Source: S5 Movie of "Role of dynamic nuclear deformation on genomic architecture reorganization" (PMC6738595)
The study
The authors use mouse embryonic stem cells lacking the lamin B receptor (LBR) and lamins A/C, two proteins that tether heterochromatin to the nuclear envelope. They differentiate these double-knockout cells into neural stem cells and then neurons, and combine live imaging with mathematical modelling to study the nucleus and its chromocenters (clusters of condensed centromeric heterochromatin).

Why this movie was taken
To view the actin cytoskeleton and the nucleus together in living double-knockout cells, 3 days after neuronal differentiation began; no drug treatment is mentioned. Three panels side by side: left, merge (actin red, nucleus green); middle, nucleus (Vybrant DyeCycle Orange, a DNA stain); right, actin (SiR-Actin). Each frame is a maximum projection of 77 confocal planes, 0.2 µm apart. Frames are 15 min apart; the printed clock (h:min) runs from 00:00 to 02:30. Scale bar 10 µm.

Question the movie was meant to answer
How do actin and the nucleus each behave over time in these cells, and is there any visible relation between them?

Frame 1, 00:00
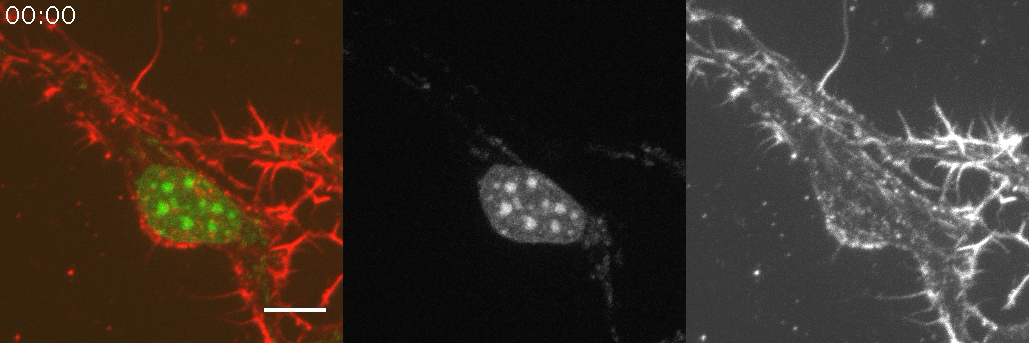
This cell, three days into neuronal differentiation, is building neurites from an actin-rich cortex while its nucleus sits in the soma without two of its usual anchors. Normally LBR and A-type lamins hold heterochromatin against the nuclear envelope, and lamin A/C also stiffens the nucleus and helps couple it, through LINC complexes, to the cytoskeleton. With both missing, chromocenters are freer to leave the periphery, and the nucleus is probably softer and more easily deformed by actomyosin or microtubule motors. The movie asks whether changes in actin and nuclear behaviour go together.

At the start, the cell is spread and polarised: one broad process leaves the soma on one side, while branched processes on the other bristle with filopodia, where SiR-Actin marks dense F-actin bundles. Actin around the soma is sparser, forming a thin cortex that thickens along the free edge beside the nucleus. Actin puncta overlying the DNA probably belong to cortex above or below it, since the projection collapses depth. The nucleus is a smooth oval about 18-19 µm long, tapering toward the branched side, in interphase, with roughly ten separate chromocenters, many apparently interior. Faint extranuclear DNA-dye specks along the processes may be mitochondrial DNA or nonspecific staining.

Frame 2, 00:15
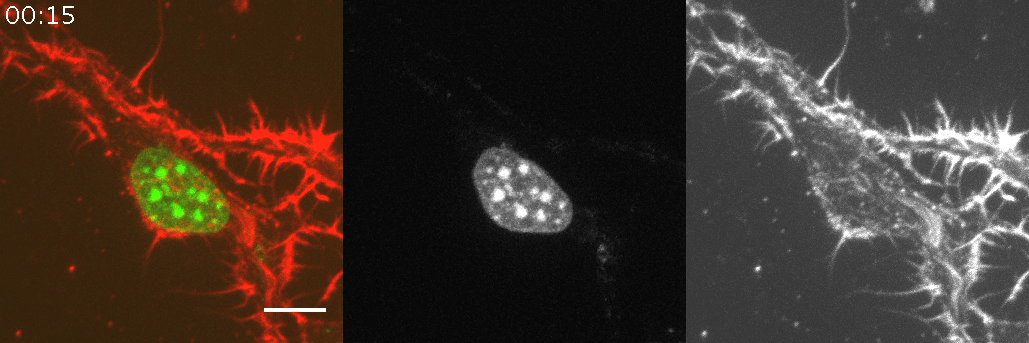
The nucleus has moved about 2.2 µm toward the broad process relative to the substrate specks, and F-actin has built up just behind it. It has also begun to turn, by roughly 4 degrees judged from the chromocenters and more by its outline, bringing its long axis closer to the line of the process. The cortex along the free edge drew in with the nucleus and extended a longer filopodium.

SiR-Actin marks a new dense, arc-shaped band between the trailing nuclear end and the base of the opposite process, where signal was sparse before. In migrating interneurons, F-actin and myosin II gather behind the nucleus before it moves and squeeze it forward, whereas cerebellar granule neurons show no such build-up [PMC7490296]. This band may therefore be contractile; it could equally be cortex filling vacated space, and one interval cannot show which came first. Actin also brightens along the processes, which may partly reflect continued probe binding.

The tapered trailing end rounds up, and the chromocenters draw about 10% closer together along the long axis while spreading slightly across it, so the chromatin is compressed along with the nucleus; a tilt in depth could add to this. They kept their neighbours, and none clearly fused.

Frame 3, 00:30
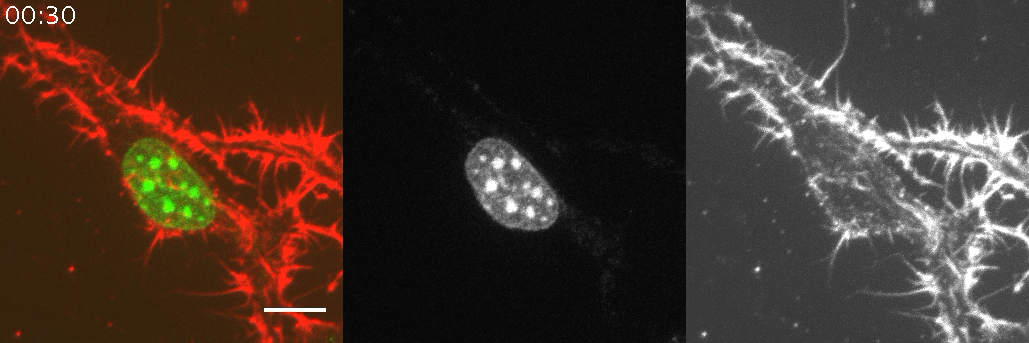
The nucleus keeps moving toward the broad process, travelling about 1.8 µm relative to the substrate specks, so this is sustained migration within the soma rather than a single jolt. It also turns about 6 degrees in the same sense as before, bringing its long axis closer to the line of the process. The flattened flank rounds out and the small nub near the leading end disappears, leaving a smoother oval.

Rotation and travel account for most of the chromocenter motion: those along the free-edge flank move farther than those on the opposite flank, as a turn would produce. Each keeps its neighbours, and none fuses or splits. Even without LBR and A-type lamins, the chromatin is carried largely as one body over 15 minutes, with slight further shortening.

The actin band behind the nucleus persists. It has narrowed into a bright streak that runs from the nuclear flank and curves toward the base of the opposite process, and its SiR-Actin signal is slightly stronger than before; the free-edge filopodium also holds its length. A rear actin structure thus accompanies continued movement, as a sustained contraction would, although this movie has no myosin marker. Microtubule motors pulling from ahead, unseen here, could also turn and align the nucleus.

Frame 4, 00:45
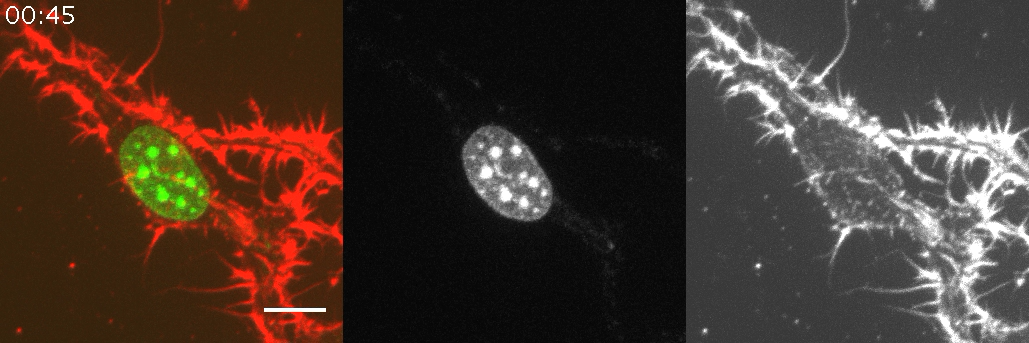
The nucleus is still travelling, by about 1.5 µm in 15 minutes once the small field shift is removed, but its path now angles more toward the actin-dense side of the soma as well as toward the broad process. It turns roughly another 4 degrees in the same sense, which now carries its long axis slightly past the line of the process. That weakens my earlier suggestion of progressive alignment; uneven forces on different sides of the nucleus would explain the turn better.

Translation and rotation account for nearly all chromocenter motion, so neighbours stay together and none clearly fuses. A chromatin-poor area bordered by a curved strand is clearer now and is probably a nucleolus.

F-actin behind the nucleus stays dense: the narrow streak has gathered into a broader, compact patch between the trailing end and the base of the opposite process. Thin curved actin strands also cross the nucleus, probably in cortex above or below it. The free edge keeps its cortex and its filopodium extends a little further. Rear actin and nuclear movement therefore still go together, but a contractile push and passive gathering of cortex behind the nucleus would look the same.

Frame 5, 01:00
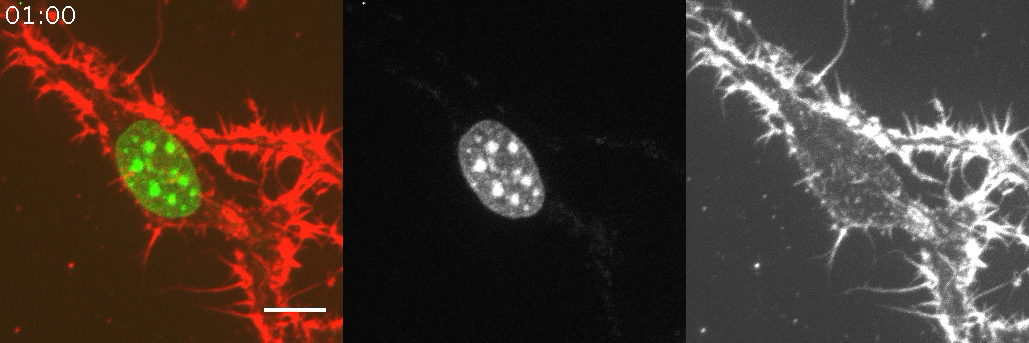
The nucleus is still moving but more slowly, its centre shifting about 1.0 µm against 1.5 µm before, again along the line of the broad process. It turns another 5-7 degrees in the same sense as in every interval so far, so the long axis swings further past the line of the process. Chromocenters along the free-edge flank move about three times as far as one on the opposite, actin-dense flank, as a rigid turn about a point near that flank would produce. Repeated turning in one sense suggests a persistent torque, perhaps from motors pulling off-centre, though drag or adhesion along the actin-dense flank could also pivot it.

The chromocenters keep their arrangement, with no fusion or splitting, and the nuclear outline stays a smooth oval.

F-actin remains concentrated behind the nucleus, in a compact patch that has shifted slightly forward, following the trailing end. The free-edge cortex and its filopodium change little. The patch is as bright as before although the nucleus has slowed, so its strength alone does not set nuclear speed.

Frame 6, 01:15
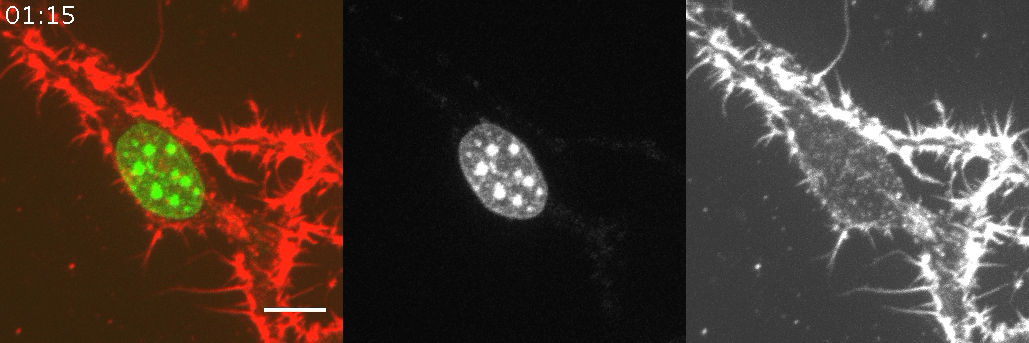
The nucleus has almost stalled: relative to the substrate specks its centre moves only about 0.2 µm, slightly back from the broad process, after earlier steps of 1-2 µm. It also turns about 2-4 degrees in the opposite sense, bringing its long axis slightly back toward the process. That weakens my idea of a persistent torque; opposing pulls that are now nearly balanced, with small fluctuations, fit better. Crowding at the narrowing process base could also stop it, although the leading end is not visibly dented.

The chromocenters turn with the nucleus as one unit, keeping their spacing, with no fusion or splitting.

Actin remains active while the nucleus rests. SiR-Actin marks a denser, broader patch in one cortical wall of the broad process, several micrometres ahead of the nucleus, probably local protrusive remodelling. Actin over the soma looks more punctate with fewer streaks. The patch behind the nucleus is still dense, though its edges are looser. A rear patch can therefore persist without forward movement: either it is no longer contracting, or something ahead now balances it.

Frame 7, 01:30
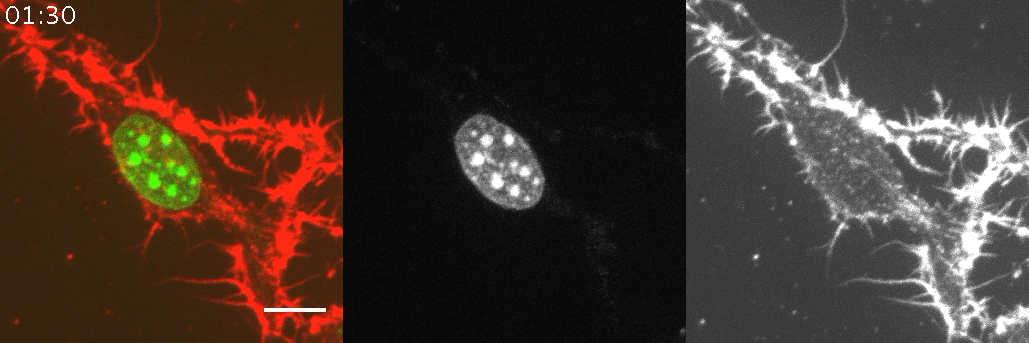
The nucleus is now parked. Everything in the field, including the substrate specks, shifts together by about 1.6 µm, so that displacement is stage or sample drift. Measured against the specks, the nucleus moves no more than about 0.3 µm and turns at most a couple of degrees. A second quiet interval makes the stall a real pause after the first hour's travel. Opposing forces probably balance, although weakened drive or confinement at the process base would look the same.

The smooth oval outline and chromocenter arrangement persist, with no clear fusion or splitting, so the chromatin shows little independent motion even without its LBR and lamin A/C tethers.

The compact actin patch behind the nucleus, present throughout the travel since 00:15, now loosens, spreading into streaks toward the opposite process and losing about a fifth of its local signal while actin at the opposite process base does not fade. Its break-up follows the stall rather than preceding it, so it did not cause the stop, but relaxation of a rear contractile zone would fit. Farther out, the gap between neighbouring branches becomes rounder as its actin border fills in, with no nuclear response.

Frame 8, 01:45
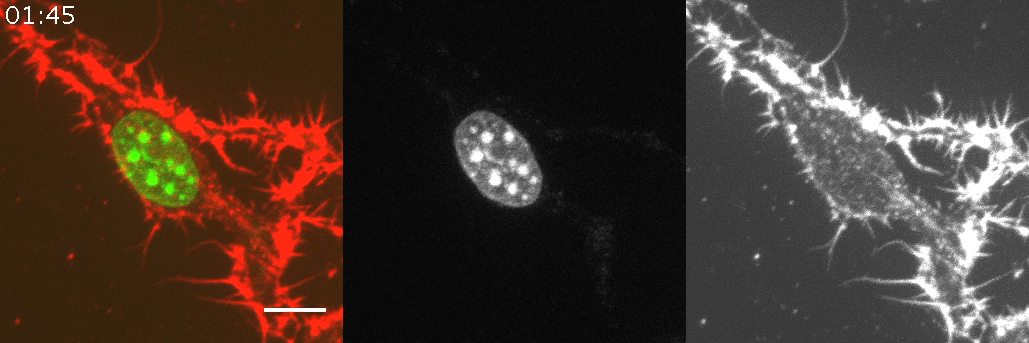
The nucleus creeps forward again by about 0.5 µm toward the broad process, a small but real step against the substrate specks and well short of its first-hour pace. The chromocenters shift with it and keep their neighbours, with no clear fusion, and the nuclear outline stays smooth.

Actin changes more. Between two branches on the side opposite the broad process, the dense F-actin bridge has thinned into a gap crossed by only a few fine strands, leaving a blunter, spiky edge on each side. The rounded opening beside it has enlarged, and part of its border has broken into short filopodia-like spikes, so the filling-in seen at 01:30 was transient. Local actin disassembly, or contraction pulling a thin sheet apart, could produce this; tension is not measured here.

This remodelling lies roughly 15 µm from the nucleus. A lost link on that side could let the nucleus slip forward slightly, but one small step cannot show that. Nearer the nucleus, the rear actin patch keeps fading into puncta and loose streaks, so this forward step needs no dense actin behind it.

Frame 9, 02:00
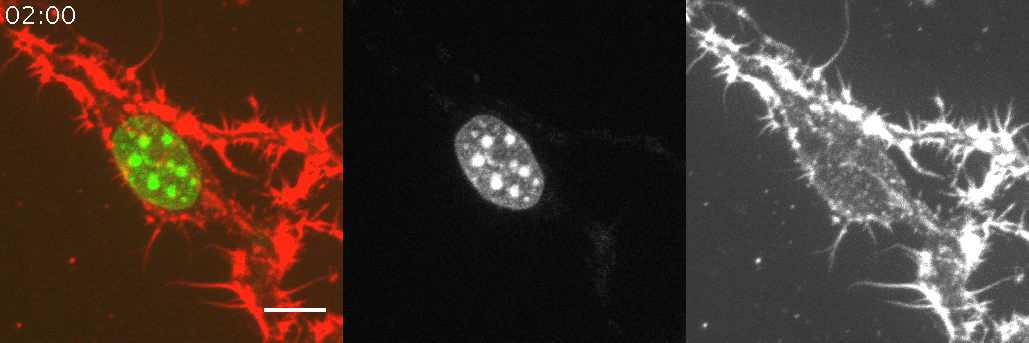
The nucleus rests after its small step. The whole field, including the substrate specks, drifts by about 0.7 µm, and the nucleus and its chromocenters drift along with it, leaving no clear movement of their own. The pattern of chromocenters persists without fusion or splitting, so the chromatin remains steady even without LBR and lamin A/C.

Actin turnover continues on a finer scale. Behind the nucleus, SiR-Actin resolves more clearly into a streak pointing toward the opposite process. A faint curved strand also runs over the trailing part of the nucleus, and actin signal over the nucleus as a whole is slightly stronger; this actin probably lies in the cortex above or below it, which the projection cannot separate. Such filaments could help hold a nucleus in place, but similar strands crossed it while it was travelling at 00:15-00:45, so their presence alone does not stop it.

Between the branches, a thin spike now reaches further across the gap that opened at 01:45, while the main opening persists. Peripheral protrusions thus keep adjusting without a visible nuclear response.

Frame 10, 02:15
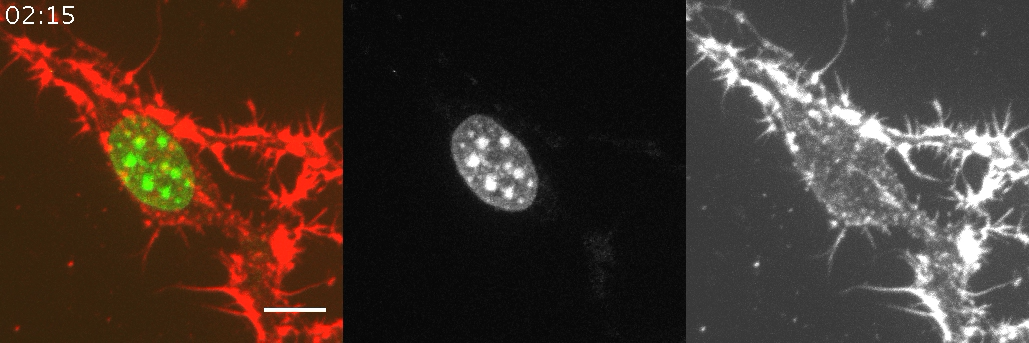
The nucleus takes another small step, about 0.7 µm toward the broad process after allowing for drift of the substrate specks: well above the roughly 0.2 µm scatter of its quiet intervals, but short of its first-hour steps. Its advance has become intermittent rather than ended. The chromocenters move together and keep their neighbours without clear fusion, so loss of both tethers still produces no visible internal rearrangement at this timescale.

Actin near the nucleus changes unevenly. Beside its trailing flank, SiR-Actin condenses into a short, brighter streak that continues as a curved strand over the nucleus, while the streak farther back toward the opposite process breaks into puncta. Filaments probably bundle next to the nucleus as they disassemble or move apart behind it. The short bundle could pull or push locally, but it is far smaller than the rear band of the first hour, and one interval cannot link it to the step.

Between the branches, a fresh spike from the dense actin clump reaches the strand opposite, and a thin arc partly re-bridges the gap below. A long filopodium nearby has largely faded or retracted. Peripheral actin thus keeps rebuilding locally.

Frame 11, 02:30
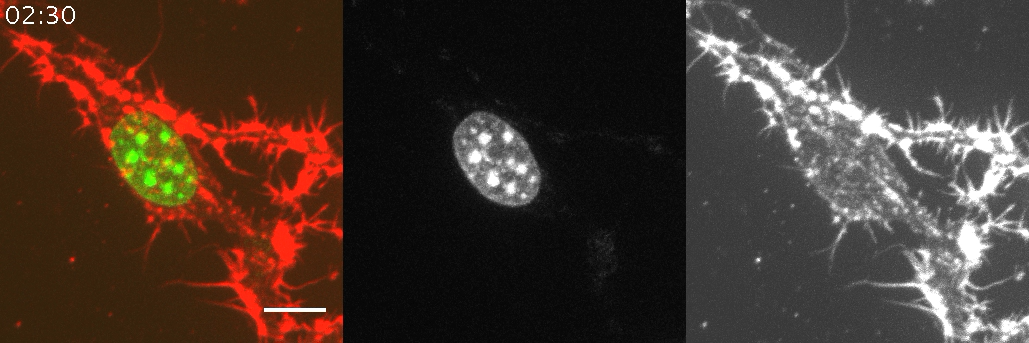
The nucleus ends the recording at rest: it and its chromocenters shift almost exactly with the substrate specks, leaving about 0.2 µm of their own movement. The last step has not continued, so late advance comes in small separate moves with pauses between.

Actin builds up right beside and over this resting nucleus. The short SiR-Actin bundle at the trailing flank brightens further, more streaks resolve along the flank facing the branches and point toward the opposite process, and the signal over the nucleus rises again. This does not move the nucleus within the interval. Between the branches, spikes from the dense clump lengthen, while a thin filopodium reappears from the opposite process.

Over the whole movie, the nucleus travelled about 6.5 µm in the first hour, then advanced only about 1.4 µm in 90 minutes, while actin remodelled throughout. A dense actin band lay behind the nucleus from 00:15 to 01:15 and dispersed after it stalled. Chromocenters kept their arrangement without clear fusion. In this one cell, rear actin and nuclear travel overlapped broadly in time, whereas peripheral changes did not track the nucleus; without perturbing actin, cause cannot be assigned.

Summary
This double-knockout cell repositions its nucleus while actin remodels its cortex and branched processes. Known routes for moving a nucleus include actomyosin squeezing from behind and dynein pulling along microtubules through LINC complexes [PMC7490296]; only actin is labelled here.

From 00:00 to 01:00 the nucleus travels about 6.5 µm toward the broad process, measured against substrate specks, in steps shrinking from about 2.2 to 1.0 µm. It rounds from a tapered shape to a smooth oval and turns the same way each interval, about 20° by the chromocenters, before turning back a few degrees. It stalls at 01:15. Afterwards it advances another 1.4 µm or so in the same direction, mostly in two small steps, at 01:45 and 02:15.

The chromocenters keep their neighbours throughout, without clear fusion, but draw about 10% closer along the long axis early on. F-actin forms a dense band behind the nucleus by 00:15, which becomes a compact patch, lasts until 01:15, then disperses from 01:30. Later an actin bridge between branches opens at 01:45, spikes partly rebuild it, and actin over and beside the nucleus strengthens to 02:30.

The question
The movie answers this partly. It shows both behaviours clearly: the nucleus moves, turns and rounds early, then advances only in small steps, while actin remodels throughout.

There is one visible relation in time. The rear actin band appears with the first nuclear step and the compression along the long axis, and stays dense while the nucleus travels. It then outlasts the movement by one interval and disperses while the nucleus is parked. This fits rear contraction of the kind described in migrating interneurons [PMC7490296], but also cortex gathering passively in the wake of the nucleus; the sampling cannot show which came first. The coupling is not strict: the patch is as bright at 01:00 as at 00:45 although the nucleus has slowed, it persists through the stall at 01:15, and the later steps occur without it. Peripheral changes, such as the opening between branches, show no consistent relation. One cell, 15-minute sampling, depth projection and no perturbation of actin leave cause open.

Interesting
1. The nucleus shortens and rounds as rear actin appears, mostly by 00:15 with smaller changes to 00:45, then keeps its shape. This could mean squeezing from behind, or release from confinement or uneven pulling. I am confident of the change but not its cause, and projected tilt may contribute. Three-dimensional shape tracking with a myosin II marker, and myosin II, dynein or LINC inhibition, would test it.

2. After that early compression, the chromocenters move almost as one body despite missing both tethers. Other chromatin contacts or crowding may hold them, and rearrangement may need stronger deformation. In the study's 44-hour recording of another such cell, the nucleus lobes and changes orientation and the chromocenter pattern differs between 30-minute frames, so this steadiness is not general. I am fairly confident for this cell over 2.5 hours. Three-dimensional tracking against wild type, with imposed nuclear deformation, would test it.

3. F-actin along the broad process becomes clumped, clearest at 02:00-02:30, compared with the more continuous borders at 00:45. This could be cortical remodelling at adhesions, or an effect of SiR-Actin, which derives from the filament stabiliser jasplakinolide; probe or light stress might also slow the nucleus. I am moderately confident of the clumping and unsure of its cause. Lower dye and light doses, or a different actin reporter with an adhesion marker, would test it.

